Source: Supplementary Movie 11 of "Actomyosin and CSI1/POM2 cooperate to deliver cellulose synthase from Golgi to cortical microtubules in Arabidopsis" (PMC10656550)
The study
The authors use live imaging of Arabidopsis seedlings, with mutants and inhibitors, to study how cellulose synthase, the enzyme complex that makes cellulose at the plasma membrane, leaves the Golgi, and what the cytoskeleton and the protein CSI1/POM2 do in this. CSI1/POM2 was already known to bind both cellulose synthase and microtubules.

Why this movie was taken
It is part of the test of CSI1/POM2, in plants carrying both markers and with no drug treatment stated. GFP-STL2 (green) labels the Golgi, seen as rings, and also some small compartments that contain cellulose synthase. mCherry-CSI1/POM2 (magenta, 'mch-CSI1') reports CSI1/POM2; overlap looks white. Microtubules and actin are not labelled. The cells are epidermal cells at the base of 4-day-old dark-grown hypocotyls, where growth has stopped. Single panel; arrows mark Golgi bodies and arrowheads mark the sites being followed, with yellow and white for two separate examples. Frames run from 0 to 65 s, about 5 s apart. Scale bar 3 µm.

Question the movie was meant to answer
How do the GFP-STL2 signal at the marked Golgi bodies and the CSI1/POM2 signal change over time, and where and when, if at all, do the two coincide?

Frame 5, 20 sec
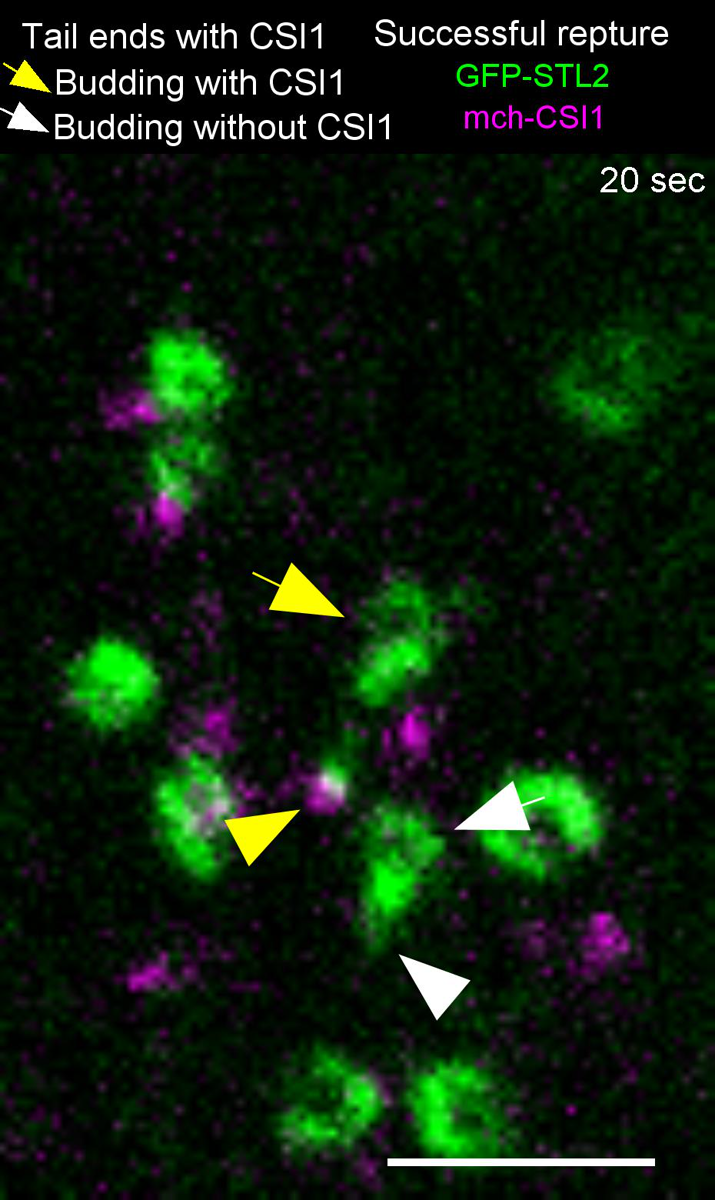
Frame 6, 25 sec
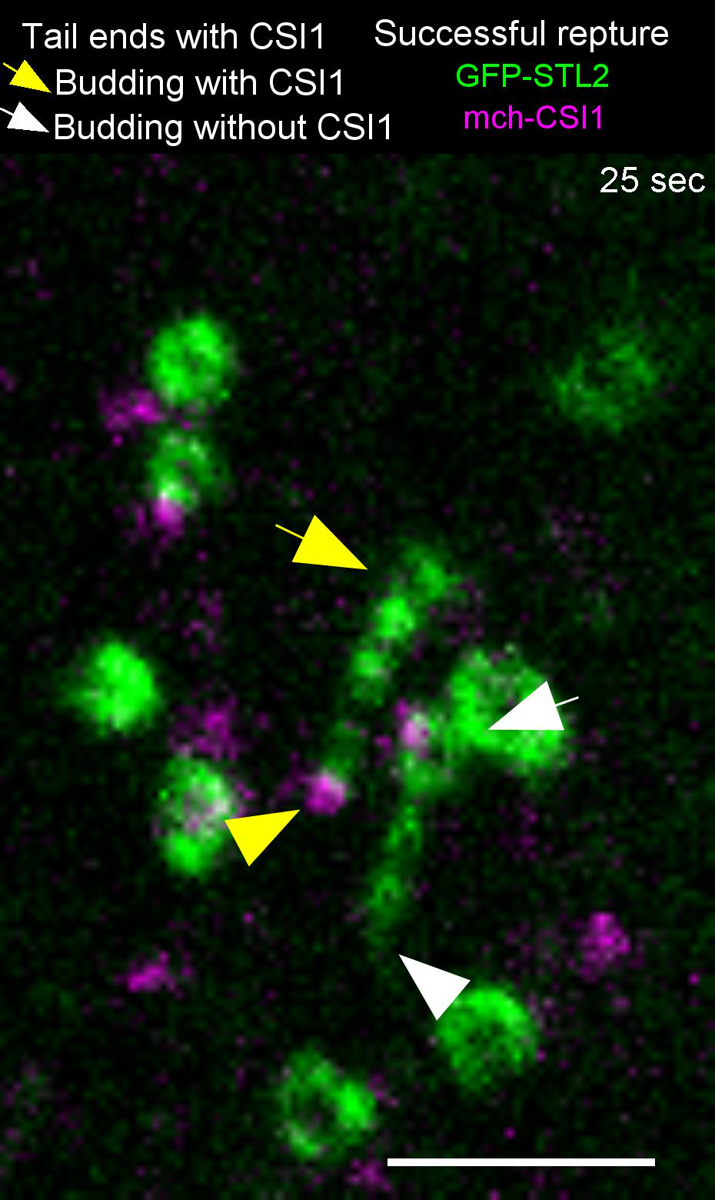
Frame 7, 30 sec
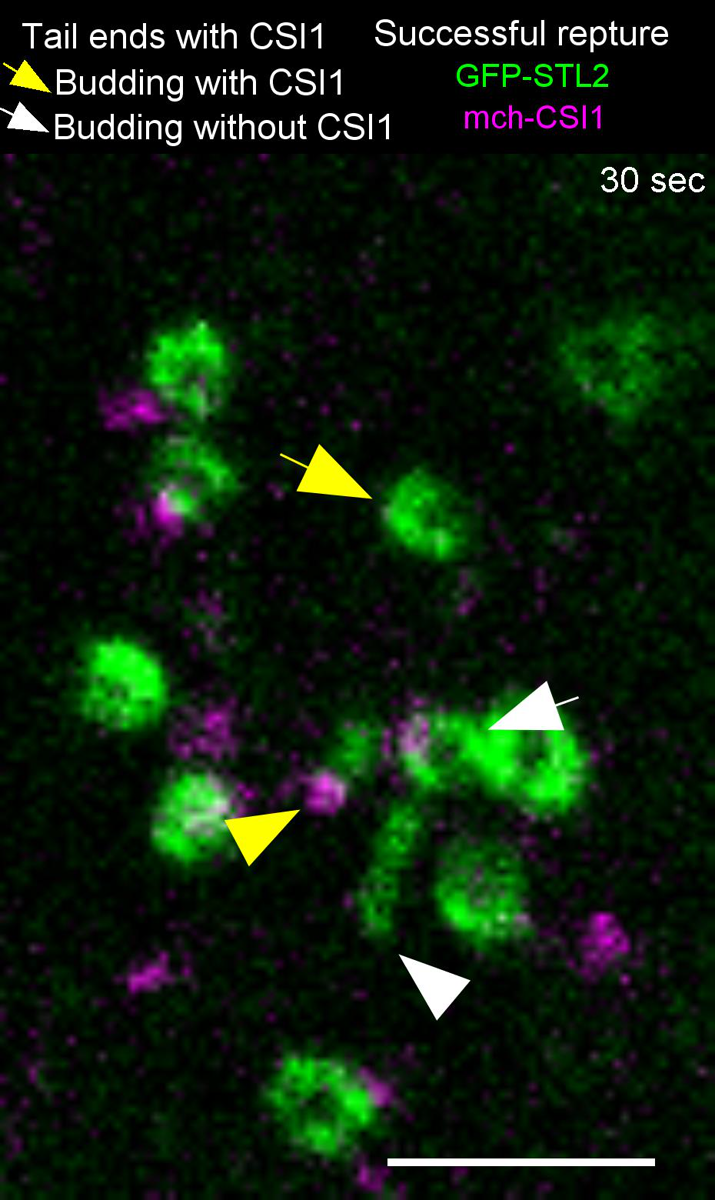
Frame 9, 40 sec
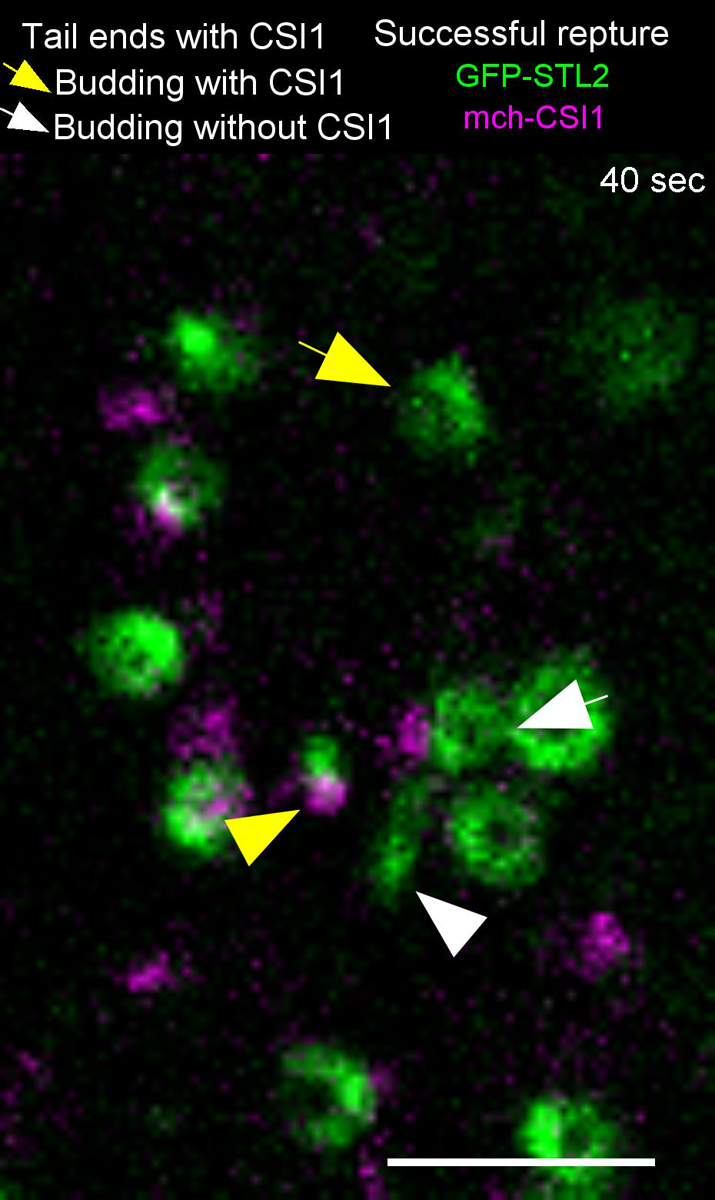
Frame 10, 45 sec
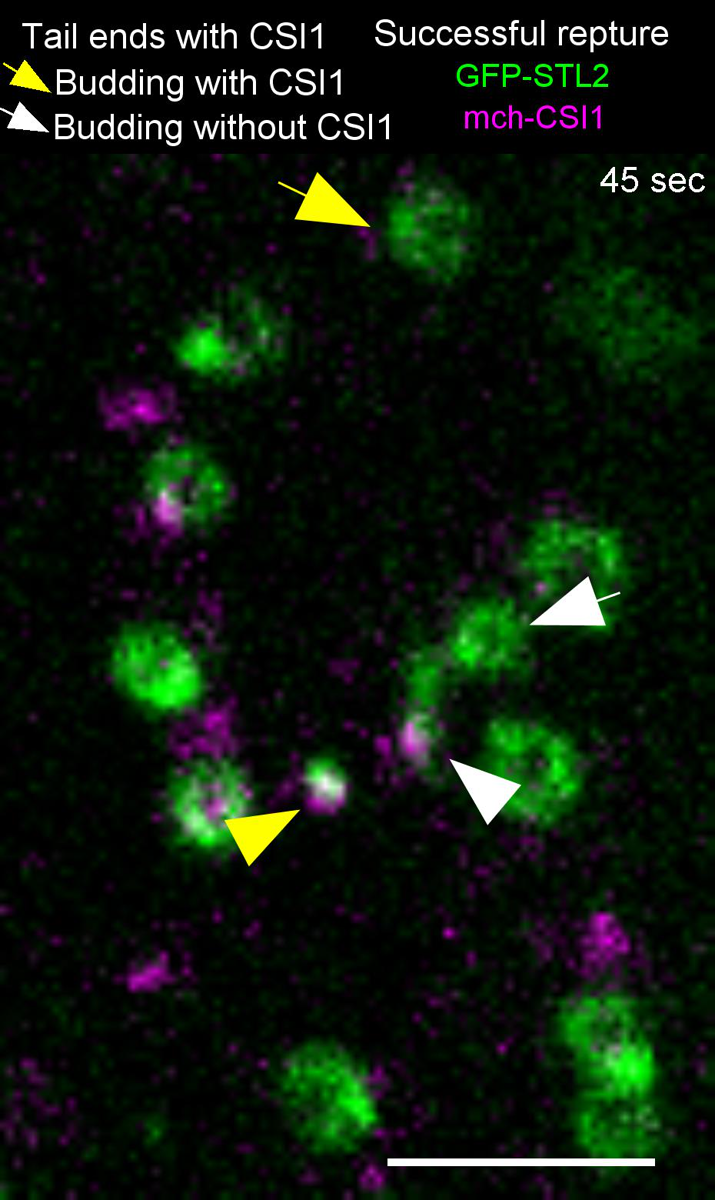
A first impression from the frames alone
The same Golgi body fails to release membrane without CSI1/POM2, then succeeds at a CSI1/POM2 spot. Frames: the first tail, about 2 µm or longer, loses its tip hold and leaves nothing behind. The later tail, of similar length, ends at the CSI1/POM2 spot at 45 s, has broken by about 55 s and leaves a compartment. Inference: the outcome may be a race between the neck breaking and the anchor letting go, with CSI1/POM2 shifting it by strengthening the anchor rather than by starting the tail. Comparing within one Golgi body removes some organelle-to-organelle variation.

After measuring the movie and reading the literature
Slipping Golgi tail breaks after reaching CSI1 spot
In one filmed event, a thin membrane tail drawn from a moving Golgi body slips, meets a spot of the microtubule-linking protein CSI1 and snaps off a small compartment there; the paper already describes this event, and the frames fit one sliding tail better than a failed tail followed by a new one.

Missing tests first: nothing here resolves the 40-45 s gap, shows microtubules, measures force, or compares many tails matched for length and speed. The movie holds one event, so it cannot establish cause or a race.

The pixels show most of what the reader saw. From 20 to 35 s the second marked Golgi draws out a tail whose tip stays still with no detectable CSI1/POM2: tip mCherry 1-6, like background, against 126-147 at the CSI1 spot 2.2-2.4 µm away. The tail reaches about 1.8 µm. The tip then moves 0.5 µm by 40 s and 1.5 µm more by 45 s, leaving nothing behind. At 45-50 s it lies within 0.25 µm of the stationary spot; by 55 s the tail has broken; at 60-65 s a compact compartment sits on the spot.

One step fails: a failed tail followed by a second is not shown. The tail is still 1.2-1.5 µm long at 40-45 s. GFP from tip to Golgi is continuous to 50 s, and the same test detects the break at 55 s, though touching Golgi bodies weaken it. One tail sliding and being caught is simplest, about 80%.

Some measurements go against tight anchoring. Around rupture, at 50-55 s, GFP on the spot is only 31-33, the broken piece ends 0.34 µm away, and the spot is dimmer. The Golgi cluster also overlay the spot earlier, at 25-30 s.

The full sequence appears in none of four other movies opened. Retraction without a compartment appears in three: Movies 8, 12 and 13. In Movie 12 a CSI1-free tail holds for about 20 s, then retracts. Movie 7 shows shift, hold and rupture without a CSI1 label.

The paper reports this very event: the end slid and became stationary on meeting CSI1/POM2, drawn in Figure 4c. It counts 36/47 ruptures with CSI1, 0/13 without and 0/35 in csi1-3, and concludes that CSI1 strengthens anchoring and need not start tails. That is the reader's inference, from better evidence. Cutting a tube by pulling against an anchor is known elsewhere (PMC5576516).

What is left is small: a race as wording, and the grouping of late-meeting tails with early ones, which could inflate the wild-type contrast but not the mutant result. The event's displacement exceeds Figure 4g but fits Figure 2d, so that mismatch carries little weight. Verdict: a real slip-then-capture event, already in the source paper.

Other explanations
1. Two tails, the first retracted and the second drawn from the CSI1 spot. For: Movie 13's tail retracts within about 2 s, and the Golgi cluster overlay the spot at 25-30 s. Against: no retracted frame, and it needs resorption plus a new 1.2 µm tail in 5 s. About 14%.
2. Length or stretching time alone sets rupture, CSI1 a bystander. For: n=1, about 30 s of stretching before rupture, weak CSI1 overlap at 50-55 s. Against: length before capture (1.6-1.8 µm) was not shorter than at 50 s (1.6 µm); Movie 12's tail was held about 20 s without breaking; csi1-3 0/35 ruptures. Not excluded for this event, about 15%; it is compatible with a sliding tail.
3. Later tail belongs to a touching neighbour. For: touching rings at 25-40 s. Against: continuous GFP and the authors' arrows. About 6%.
4. CSI1 at the first tip below detection: cannot be excluded in a display-scaled movie.
5. Drift, repeated frames or bleed-through: rejected (stationary spots, all frames differ, little GFP on the spot at 0-20 s).

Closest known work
PMC10656550 (source, opened): same event, same conclusion of anchoring rather than initiation, with counts and a mutant. Left as new: nothing in the observation; only the wording as a race and the point about how events were grouped.
PMC5576516 (opened, passages): motors elongating scaffolded membrane tubes cut them, needing an external pulling force and anchoring of the scaffold at the tube base. Same general idea; differs in endocytic BAR-scaffolded tubes, no Golgi or CSI1.
PMC9303997 and PMC12778047 (not opened, abstracts): other friction-driven scission.
PMC4906169 (not opened): STELLO proteins and CSC trafficking; abstract has no tail capture.

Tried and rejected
A check: wrong spot coordinates, redone in a check. A check: automatic Movie 13 lengths unusable (object merged with a neighbour, scale bar not reliably found) and Movie 12 narrow-tail lengths noisy (0.1-1.2 µm), so only whole ring-plus-tail length is used. Search for a frame with the first tail fully retracted: none. Drift and duplicate frames: rejected. Explicit race or within-Golgi comparison in the paper: not found. Fisher test 9/22 against 0/35 only re-expresses the paper's rounded counts and is not used as evidence.

